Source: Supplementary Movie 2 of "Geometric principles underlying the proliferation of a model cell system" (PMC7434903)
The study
The authors use agarose-based microfluidic devices to film L-forms, wall-deficient variants of the bacterium Bacillus subtilis, and examine their growth, chromosome arrangement and division with and without physical confinement.

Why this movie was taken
It is part of the basic description of L-forms that are not squeezed into channels. The cell lies in the gutter, the wider space through which medium flows past the narrow channels. Strain 4745 (RM121, a stable L-form background) carries HU-mCherry, a DNA-binding protein fusion that labels chromosomal DNA; it also carries rpoC-gfp, which is not described as shown. Left: phase contrast. Middle: HU fluorescence (red). Right: overlay of phase contrast (grey) and HU (red). The movie legend calls the signal HU-GFP, but the strain and figure legend indicate HU-mCherry. In the related figure the red brightness was enhanced to reveal dim DNA, so bright areas may be saturated. Images every 5 min; 15 frames, so about 70 min. No clock or scale bar is visible in the first and last frames.

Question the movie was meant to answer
How do the shape of an unconstrained L-form and the distribution of its DNA change, if at all, over time?

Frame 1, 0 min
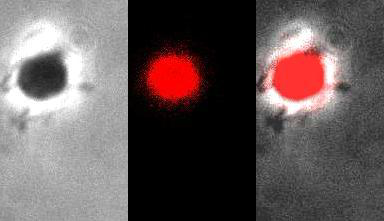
The cell is a *Bacillus subtilis* L-form, a bacterium living without its peptidoglycan wall, so only the plasma membrane encloses its cytoplasm and chromosomes. A walled rod divides by building a septum with FtsZ. L-forms, as other work shows, can proliferate without that machinery: when they make membrane faster than volume, the extra surface lets the cell deform into tubes, blebs or lobes that can pinch off. Their chromosomes keep replicating, but with no rod to align them, daughters may inherit DNA unevenly. HU-mCherry binds DNA with little sequence preference and so reports where chromosomes lie. In the gutter no channel wall imposes a width, so the experiment asks what shape the cell takes by itself and whether its DNA follows.

At the start the cell is a single compact body, nearly round with one blunt corner, and has no long extension. Its uniformly phase-dark interior indicates dense, retained cytoplasm, so the membrane is probably intact. HU-mCherry fills almost the whole body, consistent with abundant DNA, probably several chromosome copies; because the signal is saturated, separate nucleoids or DNA-free pockets could be hidden. The faint specks beside the cell show no clear HU signal and cannot be identified as progeny.

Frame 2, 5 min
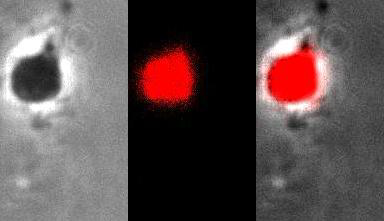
The L-form is now deforming at one place: the blunt corner has sharpened within 5 min into a short, tapered protrusion, ending in a small phase-dark knob joined to the body by a paler, thinner region. The main body stays compact and about the same size, so this is local reshaping rather than measurable growth. With no wall to hold the outline, surplus membrane could be drawn out here. Medium flow or adhesion to the gutter surface could also pull a soft membrane into a point, and a particle or small vesicle stuck to the cell could look like the knob.

HU-mCherry now bulges toward the base of the protrusion, so DNA has probably followed the cytoplasm into that corner. The knob itself is largely free of strong signal, suggesting it holds little or no DNA, although blur from the saturated body obscures the boundary. No separation is visible, so this is not yet division.

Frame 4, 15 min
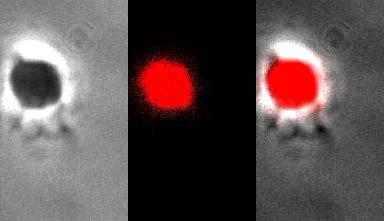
The L-form has lost its protrusion without visibly dividing. By 10 min the thin, tapered tip had become a broad, cytoplasm-filled wedge, giving the body a nearly triangular outline, and by 15 min that corner had rounded off. A much smaller, less dense knob now sits on another corner of the body. Without a wall to fix the outline, cytoplasm probably flowed into the protrusion and membrane tension then drew it back. Tumbling of an asymmetric cell in the medium could also hide the old point or carry it to the new position, so the two knobs may or may not be the same structure.

HU-mCherry follows the body through both shapes, squaring off at 10 min and rounding again by 15 min, so the DNA mass appears to deform with the cell. The new knob again lacks strong signal. The specks nearby also show no clear HU signal, so no DNA-bearing daughter is evident, although a small DNA-free vesicle could have been shed. Body size shows no clear growth.

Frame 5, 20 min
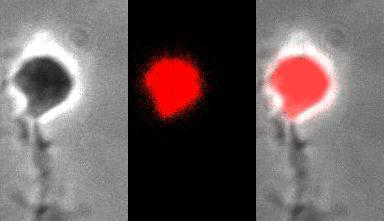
The L-form is being drawn into a point again, now as a teardrop, while the small knob seen at 15 min is no longer distinct. One flank runs nearly straight to the tip; the other curves inward between the tip and a second, blunter corner. The tip lines up with a faint, uneven strand leading away from the cell, with a shorter one beside it. A soft membrane held at two places would bow in like this, so tethering with pulling by the medium is plausible, but neither force nor flow is reported here, and spontaneous tapering of surplus membrane remains equally open. In *Listeria* L-forms, thin membrane strands linking cells can carry DNA or lack it (PMC5123018). The strands here could be such tethers, shed membrane or attached debris; the specks noted earlier may belong to them.

HU-mCherry extends into the taper almost to its tip, so DNA has probably moved in with the cytoplasm, whose paler phase contrast there suggests a thinner region. The strands show no clear HU signal. The body remains one piece, without visible division, and its broader outline, roughly 15% more projected area than at 15 min, is more likely stretching or flattening than growth in 5 min.

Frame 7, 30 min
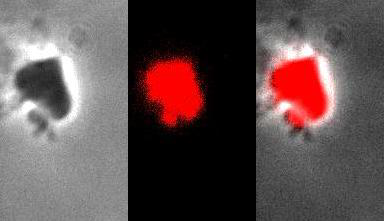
The L-form now has a small DNA-bearing companion, the first sign of a possible daughter. By 25 min a compact, phase-dark body with HU-mCherry lies beside the cell, about where the tip of the taper and the root of its strand lay at 20 min, while the cell's own point has moved well to one side. HU had filled that taper almost to its end, so the companion may be the old tip pinched off with DNA inside. No neck or scission is visible, and a small L-form could equally have drifted in, as an elongated, HU-free object appears at 25 min and is gone by 30 min. By 30 min the companion is paler and less regular, yet still HU-positive. HU glow runs on into the main cell at both times, although phase contrast shows a pale gap at 25 min, so a thin connection cannot be excluded.

The main cell keeps remodelling: its point fills into a broad, rounded lobe by 30 min, while a sharp corner forms at the opposite end. HU-mCherry fills both, so DNA again follows the cytoplasm. The strand seen at 20 min is gone by 25 min although the cell stays pointed, so pulling by that strand alone cannot explain the deformation.

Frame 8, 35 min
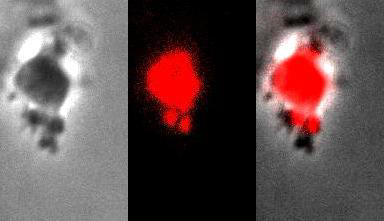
The L-form has probably budded off DNA-bearing material where its rounded lobe stood at 30 min. That lobe is gone, and a cluster of small phase-dark bodies now lies at that end, across a pale gap from the main cell. One compact body close to the lobe's former position is clearly HU-positive. A second HU focus only partly overlaps its neighbour, perhaps because the bodies moved between exposures, and may be the companion seen earlier. The lobe may have narrowed and pinched, as a fluid membrane with excess surface can, but scission fell between frames; retraction of the lobe and arrival of drifting bodies remain possible.

The outermost body lacks clear HU signal, so any products carry DNA unequally. HU still tapers from the main cell toward the cluster, so thin connections may persist. The main cell has pulled back into a compact, angular shape and keeps most of the DNA-covered area. A new knob with little HU signal sits at its opposite end, near where the corner had sharpened.

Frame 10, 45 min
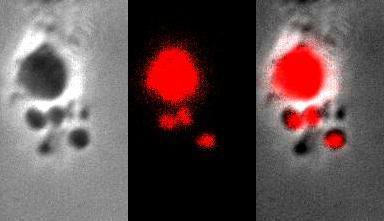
The L-form has now most likely separated from several small daughters, at least three of them carrying DNA. At 40 min its end was drawn out in uneven lobes that seemed to touch the cluster, with HU-mCherry nearly continuous between them. By 45 min that end has rounded up, leaving a clear pale gap in phase contrast; the HU linking it to the nearest two bodies dims to a faint glow, which could be blur from the bright parent. This sequence fits thin membrane necks stretching, breaking and resealing, after which tension smooths the parent. The breaks themselves were not captured, and simple contact followed by drift remains possible.

Two HU-positive bodies still touch and may be joined, while a third, distinct since 40 min, has moved away as a round, phase-dark sphere with no HU link left. Its dense interior suggests a sealed membrane that kept its cytoplasm. The outermost body and a small speck still lack clear HU, so partitioning appears uneven. The parent keeps by far the largest DNA-covered area. Its projected area is about a tenth to a sixth below that at 30 min, the direction expected if it gave up material, although it was flatter then. Its far end remains pointed, without the distinct knob.

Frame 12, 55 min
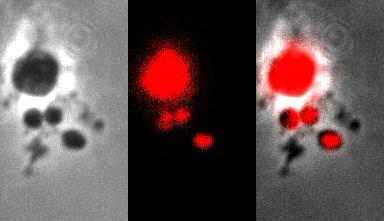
The small bodies are now behaving like independent, membrane-sealed L-forms. The two touching ones have become smoother and rounder, as fluid membranes relaxing to their smallest surface would. A short dark bridge joins them at 50 min and is just as dark and about as wide at 55 min, so it is not visibly narrowing; it could be a shared neck or the contact of two spheres. Both stay HU-positive, so each probably keeps DNA. All three daughters look larger and darker than at 45 min. Growth, cytoplasm flowing in or better focus could do this, and growth alone seems quick for 10 min.

The third daughter carries a small HU-free knob at 50 min, then becomes oval by 55 min with a speck lying apart. It may have shed a vesicle, taken the knob back in or begun to elongate, but the speck already nearby at 45 min could simply have touched it and drifted off. The outermost body turns irregular, branched and paler, still without HU, so it is more likely membrane remnant or debris than a viable daughter.

The parent rounds up by 50 min and shows only a slight bulge at its far end by 55 min. HU still fills it, and its outline is now roughly 15% smaller in area than at 45 min, consistent with retraction of flattened lobes or lost material and opposite to growth.

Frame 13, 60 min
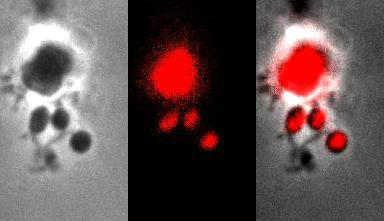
The parent L-form is deforming again after its rounded interval: by 60 min it has a broad lobe at one end, a blunter one at the other, and shallow indentations between them. Surplus membrane or pulling by flow could produce this, but there is no narrow neck, so it is not yet division. HU-mCherry still fills most of it; the uncovered edge may reflect movement between exposures.

One of the paired daughters stretches from a near-sphere into a clear oval and the other elongates slightly. Their HU foci are well separated in this frame, supporting DNA in each, while a faint dark contact remains between the bodies. Thin, HU-free strands run from the outermost remnant to this pair, one reaching the end of the more elongated daughter, and a short one leaves the other daughter toward the parent. They may be membrane tethers that pull on the daughters, although growth or a change of orientation could also lengthen them. In *Listeria* L-forms such strands are membrane and can let cytoplasm pass between linked cells (PMC5123018); nothing here shows whether these do.

The third daughter is round again, making the sustained elongation suggested at 55 min less likely; relaxation or tumbling fits better.

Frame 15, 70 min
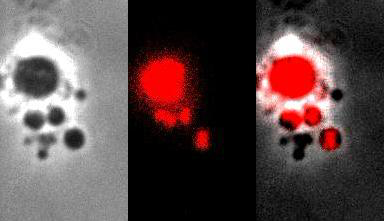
The L-form family ends the movie relaxed: the parent still shows an uneven, paler, probably thinner lobe at 65 min, then becomes a smooth, nearly round body by 70 min, without a DNA-bearing bud. A small knob on its flank at 65 min is gone by 70 min, when an HU-free sphere lies nearby. This could be a shed vesicle, but it might have drifted in.

The paired daughters are rounder by 65 min as most of the strands disappear, so their earlier ovals were probably pulling or tilt rather than growth. Their dark bridge is plain at 65 min and has faded to a pale contact by 70 min, as if a neck had thinned or the two had eased apart, but complete separation is unproven. Their HU foci blur together again, so the clean separation at 60 min did not last in the images. The daughters, larger at 60 min than at 45 min, enlarge no further. The outermost remnant breaks up into small, HU-free beads, as unstable membrane tubules can.

HU-mCherry persists in the parent and three daughters, but its shifted or narrowed patches may reflect motion between exposures. Overall, the unconfined L-form changed shape repeatedly, its DNA followed, and probable budding left most DNA-covered area in the parent. The parent did not grow: its final projected area is about a quarter below that at 5–15 min, which fits loss of material plus rounding of a flatter cell.

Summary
This *Bacillus subtilis* L-form has no wall, so its fluid membrane sets its shape. Surplus surface lets it deform, and tension rounds it up again. HU-mCherry shows DNA filling most of the compact cell at 0 min. The cell pushed out a short point at 5 min, lost it by 15 min, tapered again at 20 min and formed a broad lobe by 30 min. DNA followed the larger deformations.

An HU-positive companion appeared at 25 min about where the DNA-filled tip had been at 20 min. By 35 min the lobe had been replaced by a cluster of small bodies, some with DNA. By 45 min a pale gap separated the parent from three HU-positive bodies, most likely daughters formed by membrane pinching, although no scission was caught and drifting bodies remain possible. The daughters rounded up and looked larger by 55 min; two stayed linked by a dark bridge that had faded by 70 min. The parent became lobed again at 60 min and was nearly round at 70 min, about a quarter smaller in projected area than at 5–15 min. HU-free remnants broke into beads. Flow or tethers may have helped deform the cell, but neither was measured. In the authors' movie of L-forms in a dish of liquid medium, of another strain, a cell also forms tubes, lobes and a DNA-poor bead on a thin thread, so the gutter is not needed for such shapes.

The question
The movie answers partly. The unconfined L-form had no fixed shape: it was compact at 0 and 15 min, tapered at 20 min, angular beside small bodies at 35 min, and round at 50 and 70 min. Its DNA distribution changed with it. HU-mCherry filled one body at 0 min, entered the taper at 20 min, and by 45–70 min lay in a large parent and three small bodies, while other bodies lacked clear signal. Partitioning therefore looks unequal. Saturation hides individual chromosomes and DNA amount, 5 min intervals miss any scission, and flow could contribute to the shapes. One cell cannot show what is typical.

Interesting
1. The parent's projected area at 70 min is about 15–20% below that at 0 min and 25% below that at 5–15 min. If all bodies were spheres and the three came from the parent, total volume would be about unchanged from 0 min, or lower than at 15 min, while total membrane would be roughly 20–30% larger. That would fit division driven by surplus surface rather than volume growth. Confidence is low, because halo, focus and cell height affect size. Three-dimensional membrane imaging, with fatty-acid synthesis reduced, would test this.

2. HU covers mainly one side of one paired daughter at 55 and 70 min, while the parent is filled. Small daughters may hold one or a few compact nucleoids. Confidence is low, since motion between exposures could shift the signal, and the narrow band in the third daughter is seen only at 70 min, in a compressed image. Unsaturated, simultaneous imaging with labelled replication origins would count the chromosomes.

3. Several small bodies lack HU, and a branched remnant becomes beads between 55 and 70 min. This could be shed membrane whose tubules break up, or debris. *Listeria* L-forms make membrane strands bearing small vesicles (PMC5123018), so shed membrane is plausible. Confidence is moderate for absent DNA and low for origin. A membrane dye, a cytoplasmic marker and faster imaging, with flow on and off, would separate these.

